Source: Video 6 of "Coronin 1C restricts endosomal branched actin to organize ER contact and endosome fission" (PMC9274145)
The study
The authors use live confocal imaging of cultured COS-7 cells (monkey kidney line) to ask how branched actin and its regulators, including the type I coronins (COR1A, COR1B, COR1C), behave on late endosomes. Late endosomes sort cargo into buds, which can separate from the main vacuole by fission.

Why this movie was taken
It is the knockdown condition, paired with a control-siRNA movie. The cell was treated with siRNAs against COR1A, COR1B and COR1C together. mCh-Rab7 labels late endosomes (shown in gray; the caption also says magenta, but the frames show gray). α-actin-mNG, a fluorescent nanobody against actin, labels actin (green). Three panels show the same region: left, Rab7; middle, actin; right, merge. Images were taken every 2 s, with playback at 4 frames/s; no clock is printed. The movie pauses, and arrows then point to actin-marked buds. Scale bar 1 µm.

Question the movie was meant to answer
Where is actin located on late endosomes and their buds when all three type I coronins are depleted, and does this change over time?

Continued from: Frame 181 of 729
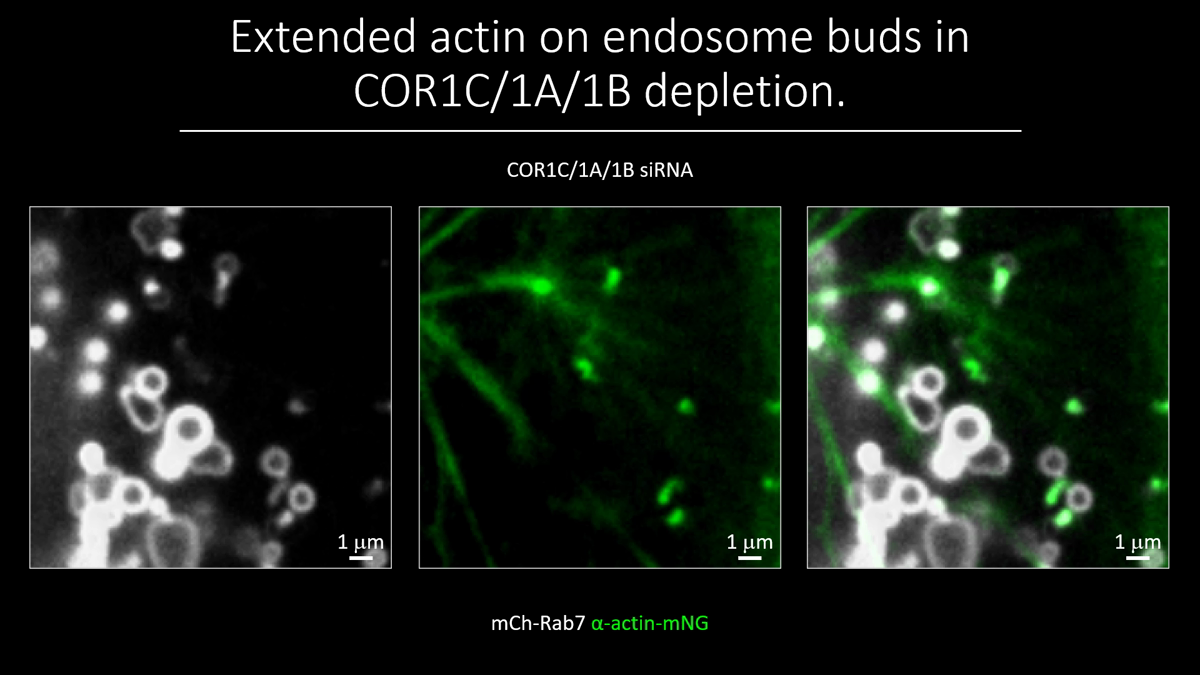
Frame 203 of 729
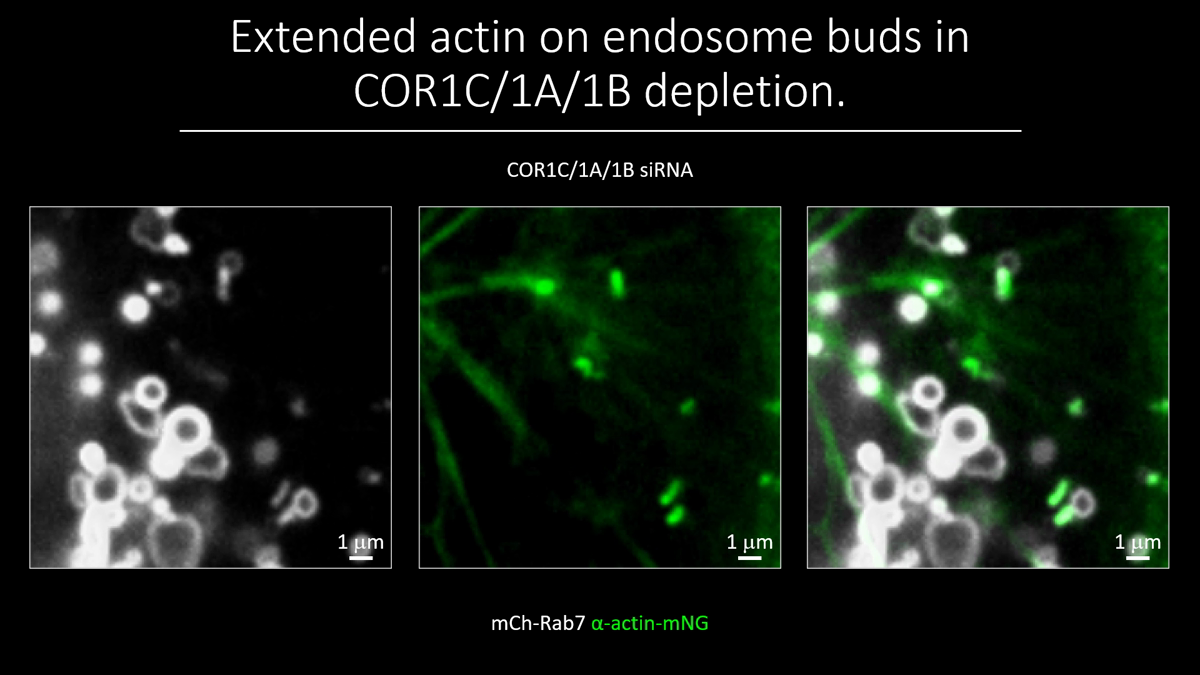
Two neighbouring structures now carry actin along most of their visible length. The lower one, which I called a punctum, lengthens into a short rod, and a Rab7 tail now joins it to the brighter endosome's rim. It was probably the mobile structure that travelled here, so it may be a carrier docking on this vacuole; a bud whose neck was out of section until now is the alternative. The other rod stays beside it while the dimmer endosome first sends a Rab7 stalk to it, then narrows to a teardrop with a short tail, which strengthens that parentage. That endosome finally becomes a filled, blurred disc, as expected if its focal plane shifts, so the lost connection is not evidence of scission.

On the small endosome near the cable junction, actin lengthens to about 1.1 µm, but Rab7 still extends past it for most of the interval. At the end actin seems to reach nearly to the tip, yet the two labels are offset sideways there, so the bud was probably swinging between exposures. Filaments persisting without coronin-assisted debranching could explain the long coat.

Coverage still varies: below the junction, a faint Rab7 tubule carries a compact actin patch with only weak extension.

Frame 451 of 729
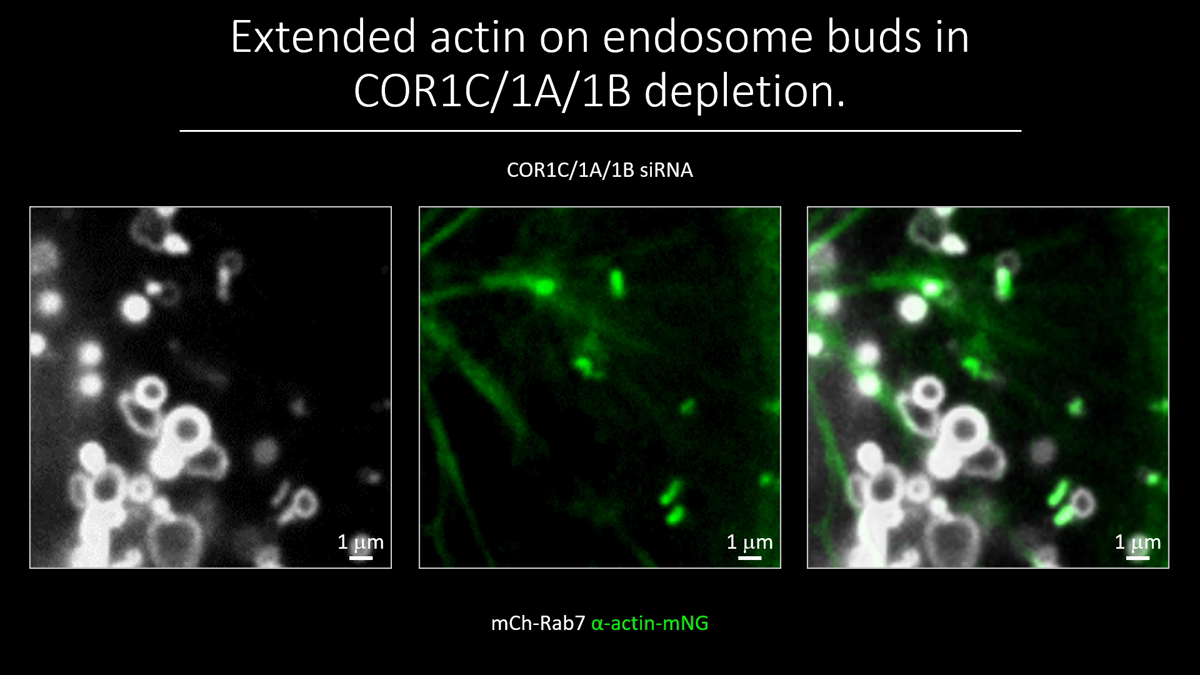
Nothing here reports new endosome behaviour: the movie is held on one moment while the authors mark four buds, so the unchanged actin and Rab7 say nothing about filament stability or the absence of fission.

At this moment, actin runs along most of the Rab7-positive bud of the small endosome near the cable junction, and along both neighbouring rods. Only the lower rod has a visible Rab7 connection to the brighter endosome. The fourth bud is the Rab7-bright spot beside a dim vacuole at the junction, where actin forms a compact patch. I earlier treated actin overlap at this junction as probably incidental, but this spot may carry a true bud coat, although the adjoining cable contributes signal. Slow branch removal without type I coronins remains a plausible cause of the long coats; these selected examples cannot establish it without the control.

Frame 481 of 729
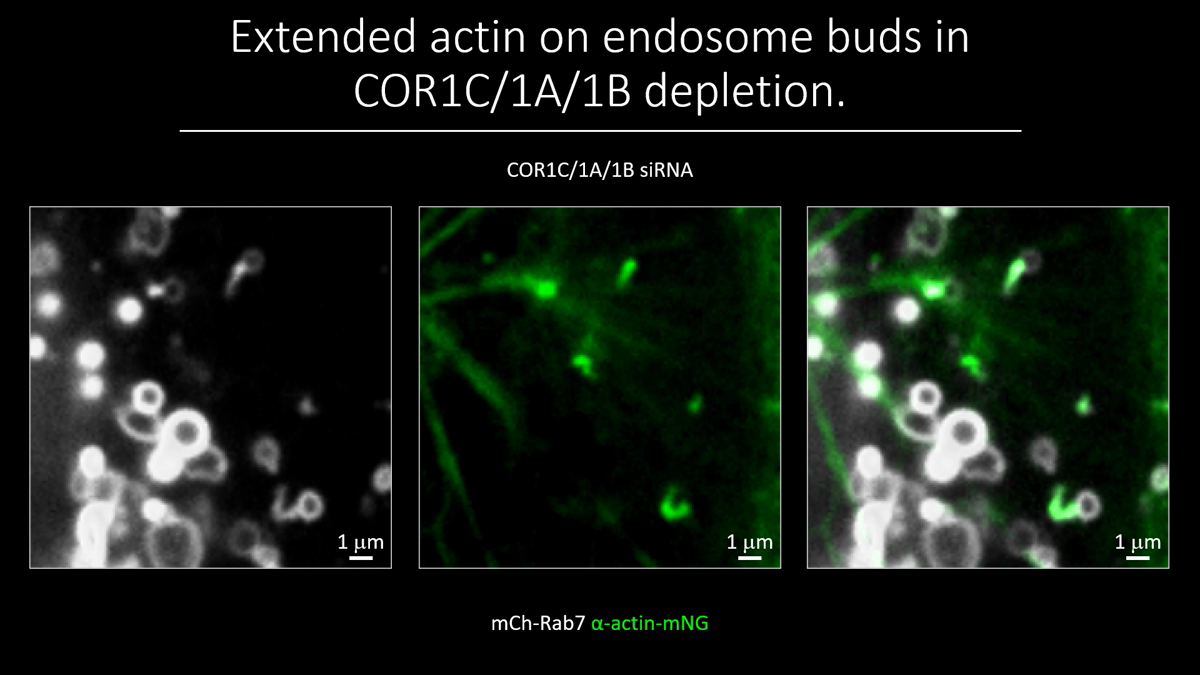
The two neighbouring actin-coated rods now join at their far ends. They stay parallel and separate through most of the interval, then their ends away from the vacuole draw together, and Rab7 and actin trace a hook leading to the brighter endosome's rim. The two have different histories: the upper rod has lain between the round endosomes from the start, and the lower one probably arrived as the mobile structure. Contact between two coated structures therefore explains the hook better than one bent bud, and whether their membranes fuse cannot be judged. The dimmer endosome stays apart with only a short tail, which weakens its claim to the upper rod. Actin covers nearly all of the hook, but as two coats end to end, so its length does not measure spread along one bud.

The small endosome near the cable junction moves and tilts with its bud. Actin stays strong from the vacuole outward, but Rab7 again extends past it at the tip, so full coverage there was temporary or only apparent. At the junction, the Rab7-bright spot keeps its actin patch and vacuole while a bright neighbour touches and leaves, supporting a true bud. No scission is visible.

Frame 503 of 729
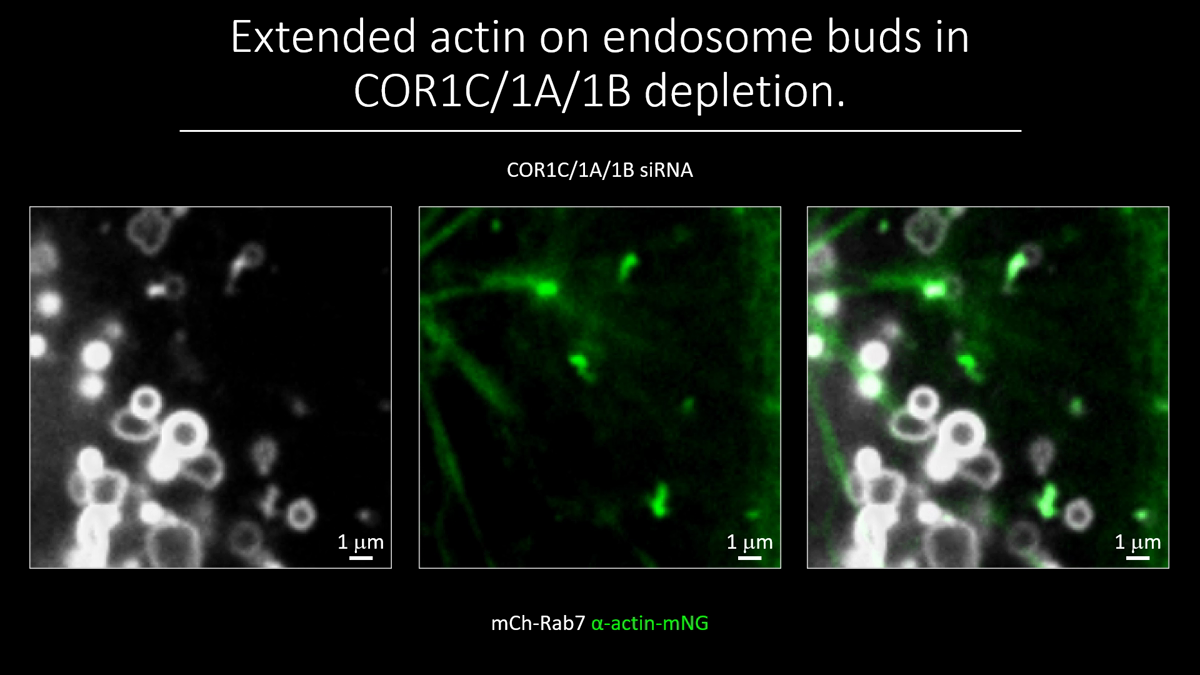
The joined, actin-coated pair loses its visible link to the brighter endosome early in the interval, forms a V and ends as an upright rod with a side bump. The V's two arms fit the two rods still touching at their ends. One arm fades, yet the total actin stays within about a tenth of what the separate rods carried, although the signal is partly saturated, so that arm probably folded against or under the other. Scission from the vacuole is possible, but the moment of separation is not visible. The pair also stays only a few tenths of a micron from the vacuole rim, so a neck may simply have left the section. The dimmer endosome still points a short tail toward it. Actin follows nearly all the Rab7 through these shape changes, so the coats belong to these structures and do not depend on a visible attachment.

The small endosome near the cable junction barely moves. Actin still covers the bud from the vacuole outward, while a thin Rab7 tail extends farther beyond it by the end, so even without type I coronins the tip can stay bare. The junction bud is short, and actin covers all of it; a bright endosome nearby disappears, further supporting the bud's independence from that neighbour.

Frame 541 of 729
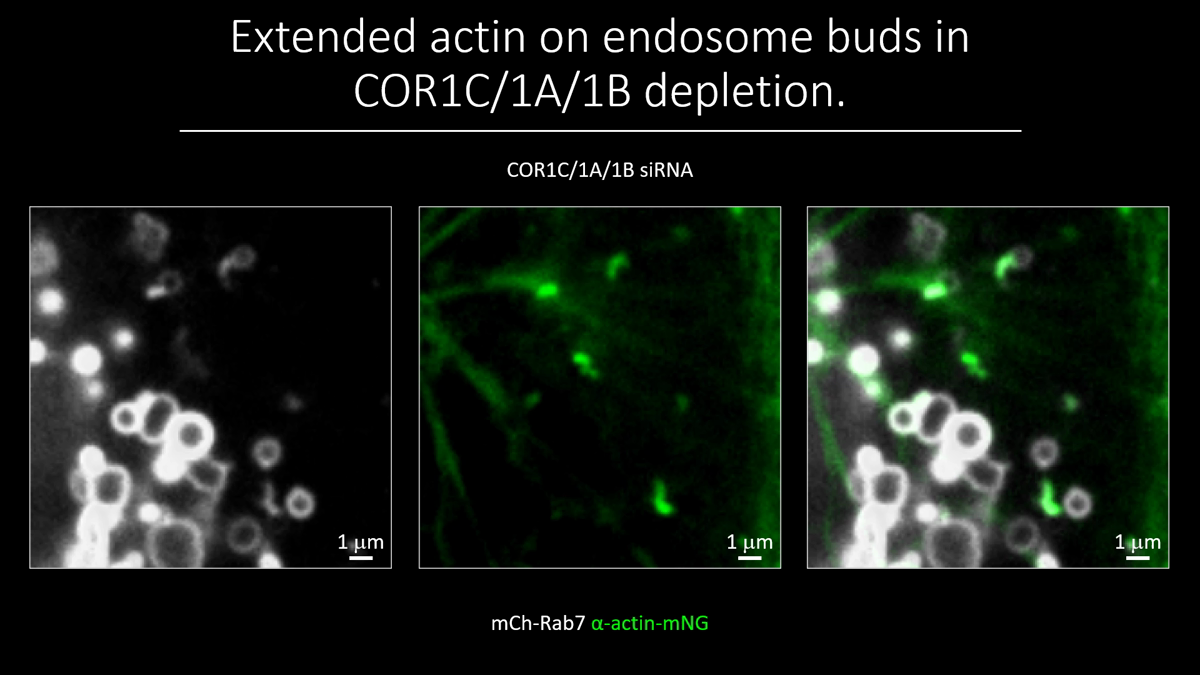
The long actin coats persist while the membranes beneath them change shape. Beside the brighter endosome, the V-derived rod settles into an L whose Rab7-positive foot points at the vacuole's rim, with actin along nearly all of it. The dimmer endosome meanwhile keeps its short tail through most of the interval, then rounds up. Its tail may have retracted or tilted away, but it takes no actin with it, which favours the brighter endosome as the attached vacuole, though no neck is resolved.

The small endosome near the cable junction stays nearly in place as its bud bends from a straight tail into a hook. Actin follows the curve and leaves less bare tip, so coverage there again varies with bud shape or tilt.

In the crowded region, a small vacuole shifts around an oval neighbour, which becomes upright, probably through crowding or motor pulling. A Rab7 bump with a modest actin patch appears between them, either a new bud or one rotated into focus. The junction bud is lengthening slightly, to almost 0.9 µm, and actin still spans all of it. No scission is visible.

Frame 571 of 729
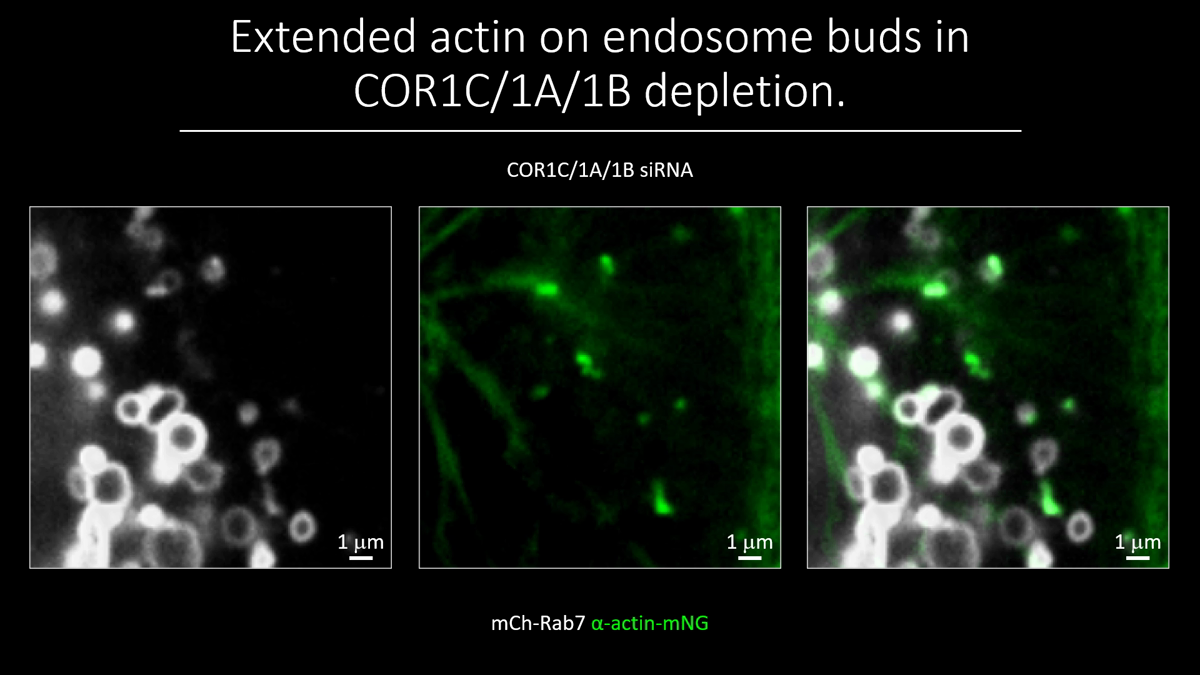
The long actin-coated bud between the two round endosomes stays put while the vacuoles rearrange around it. The dimmer endosome becomes a teardrop again, and its Rab7 tail now lines up with the bud's upper end. The brighter one moves off by about 0.8 µm late in the interval, opening a gap at the bud's foot. This reverses my last reading: the dimmer endosome is again the likelier parent, though scission from the brighter one cannot be excluded. Actin still covers most of the bud, with its foot now shorter.

The small endosome near the cable junction shifts well over a micron while its hooked bud swings over the vacuole. Actin shortens to a compact patch as Rab7 foreshortens too, so rotation explains this better than disassembly.

A small Rab7 endosome appears above the dimmer one, probably entering focus, then moves about a micron with a small actin patch at its edge. The junction bud has lengthened to about 1 µm of Rab7 with actin along all of it, so this bud is fully covered too, though the adjoining cable adds signal.

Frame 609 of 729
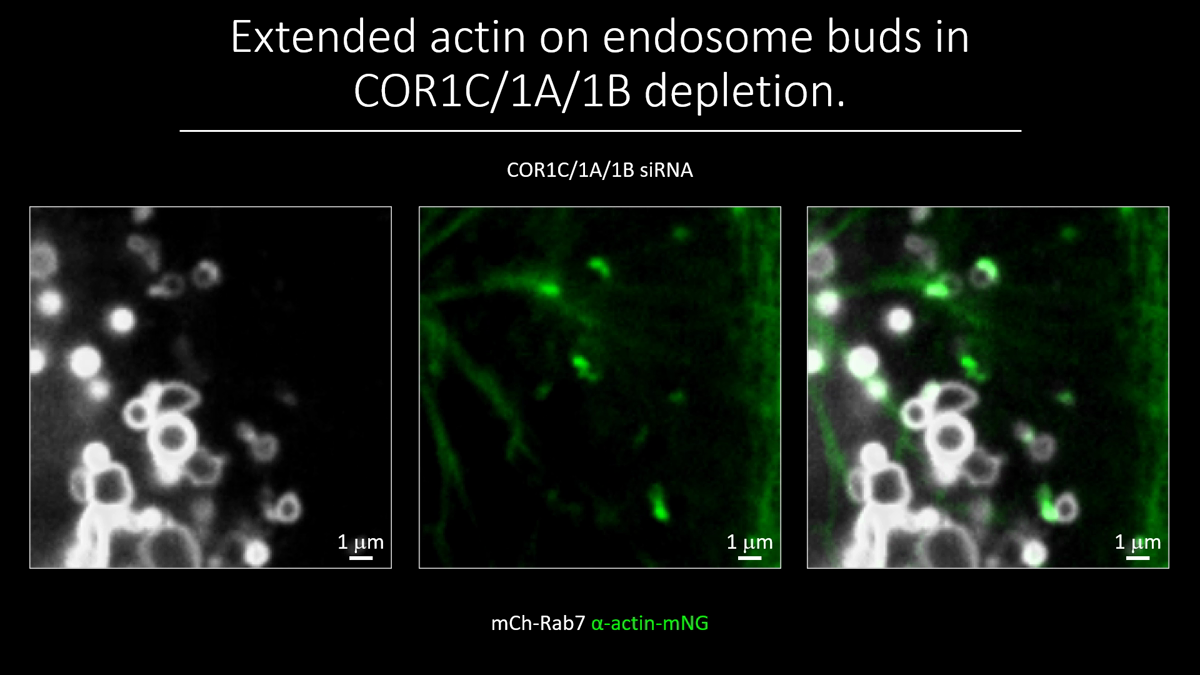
The brighter round endosome re-engages the long actin-coated bud. It approaches slowly, then closes the last half micron late, until its Rab7 rim touches the bud's foot. Meanwhile the dimmer endosome rounds up and loses the tail aimed at the bud, so I should withdraw it as the likelier parent: contact alternates, and parentage is unresolved. Through all this, actin covers most of the bud, so its long coat persists whichever vacuole is near.

The small Rab7 endosome above moves over a micron to the dimmer one, then swings partway around it, with a compact actin patch between them that brightens and then weakens. This resembles a bud with actin at its neck, but having seen it arrive, I favour contact or a tether over new budding; fusion cannot be judged.

On the small endosome near the cable junction, actin opens from a patch into a crescent along the rim, probably as the bud rotates back into the section, supporting rotation over disassembly. The junction bud stays about 1 µm long with actin along all of it.

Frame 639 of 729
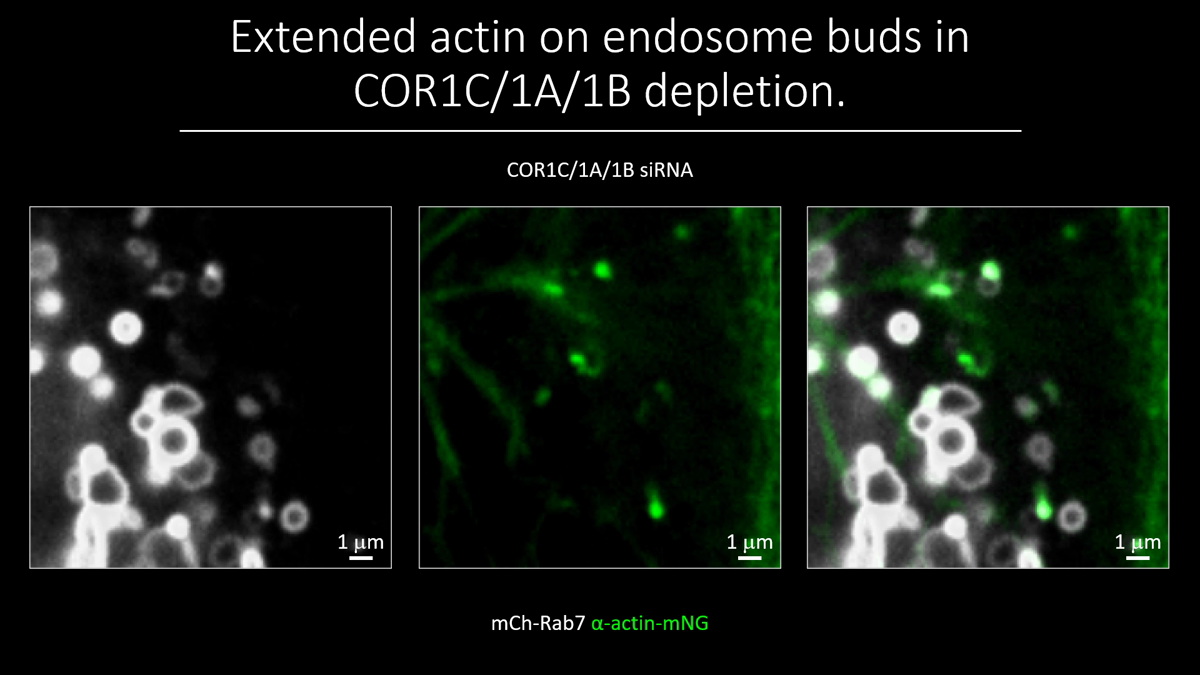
The long actin-coated bud parts again from the brighter round endosome. The vacuole keeps touching its foot at first, then moves about half a micron away fairly quickly and stays apart, while the bud straightens from an L to a rod with a swollen lower end. Scission is possible, but contact here has come and gone before and no neck is resolved. Rab7 now concentrates in the swollen end while actin tapers roughly 0.7 µm beyond it, along at most a faint Rab7 trace, so the filaments probably coat thin, Rab7-poor or tilted membrane, or trail it as a tail.

The small Rab7 endosome stays against the dimmer one, then pulls away late, nearly doubling its distance, with weak actin on its edge going along. This supports temporary contact or a tether and argues against complete fusion.

Below the cable junction, actin's weak extension becomes a clearer curved tail, with a faint Rab7 signal. On the small endosome, the actin crescent contracts to a cap over bright Rab7, probably as the bud rotates. The junction bud keeps actin along all of its roughly 1 µm.

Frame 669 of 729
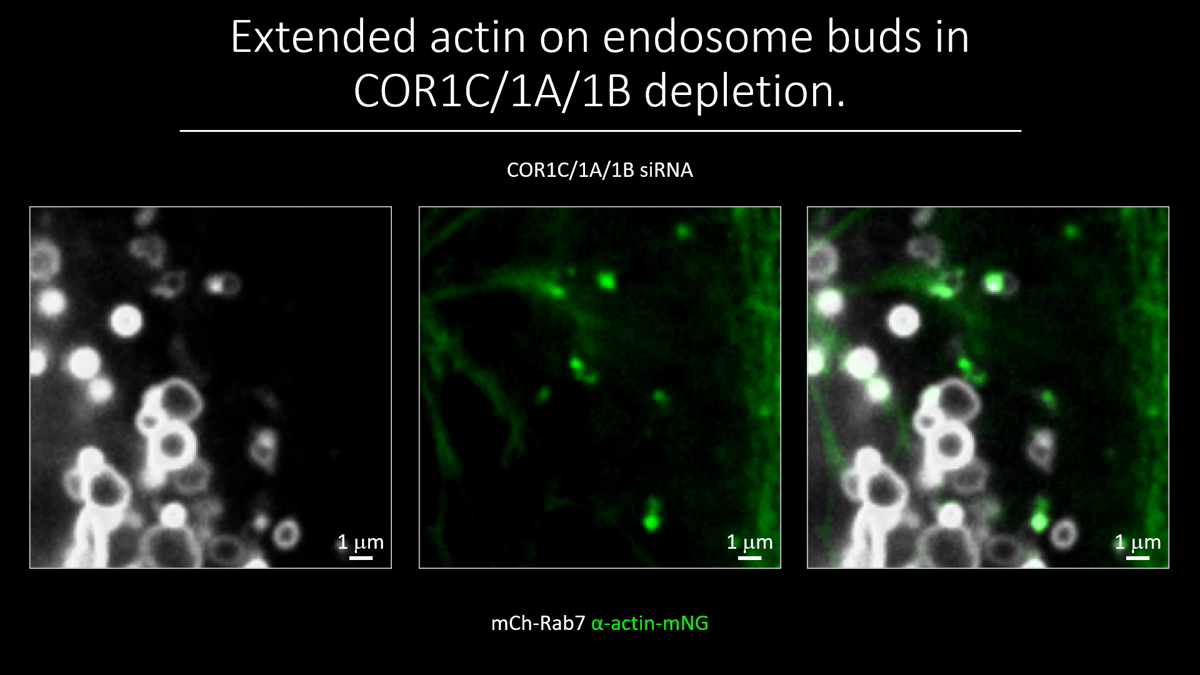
The small Rab7 endosome returns to the dimmer round endosome, closing most of a gap of nearly 2 µm in a late, fast run that fits motor pulling, and ends pressed against its rim. The weak actin at its edge fades away. The actin patch it passes, beside a faint Rab7 structure, stays behind: this is the coated bud that the brighter endosome left early in the movie, still in place and still carrying both labels. An isolated coat can therefore outlast any visible link to a vacuole. Fusion remains unproven.

The long-coated bud follows the brighter endosome as both shift by about half a micron or more, at a steady spacing of roughly 1.3 µm. A tether could explain this, which weakens the case for scission. Its tapering actin gathers into a second bead next to the bright one, through rearrangement or tilt.

On the small endosome near the cable junction, actin and bright Rab7 swing together about a quarter turn around the vacuole, so the coat is firmly coupled to the bud. Below the junction, the curved actin tail shortens and looks beaded, so its visible extent is not fixed after coronin depletion.

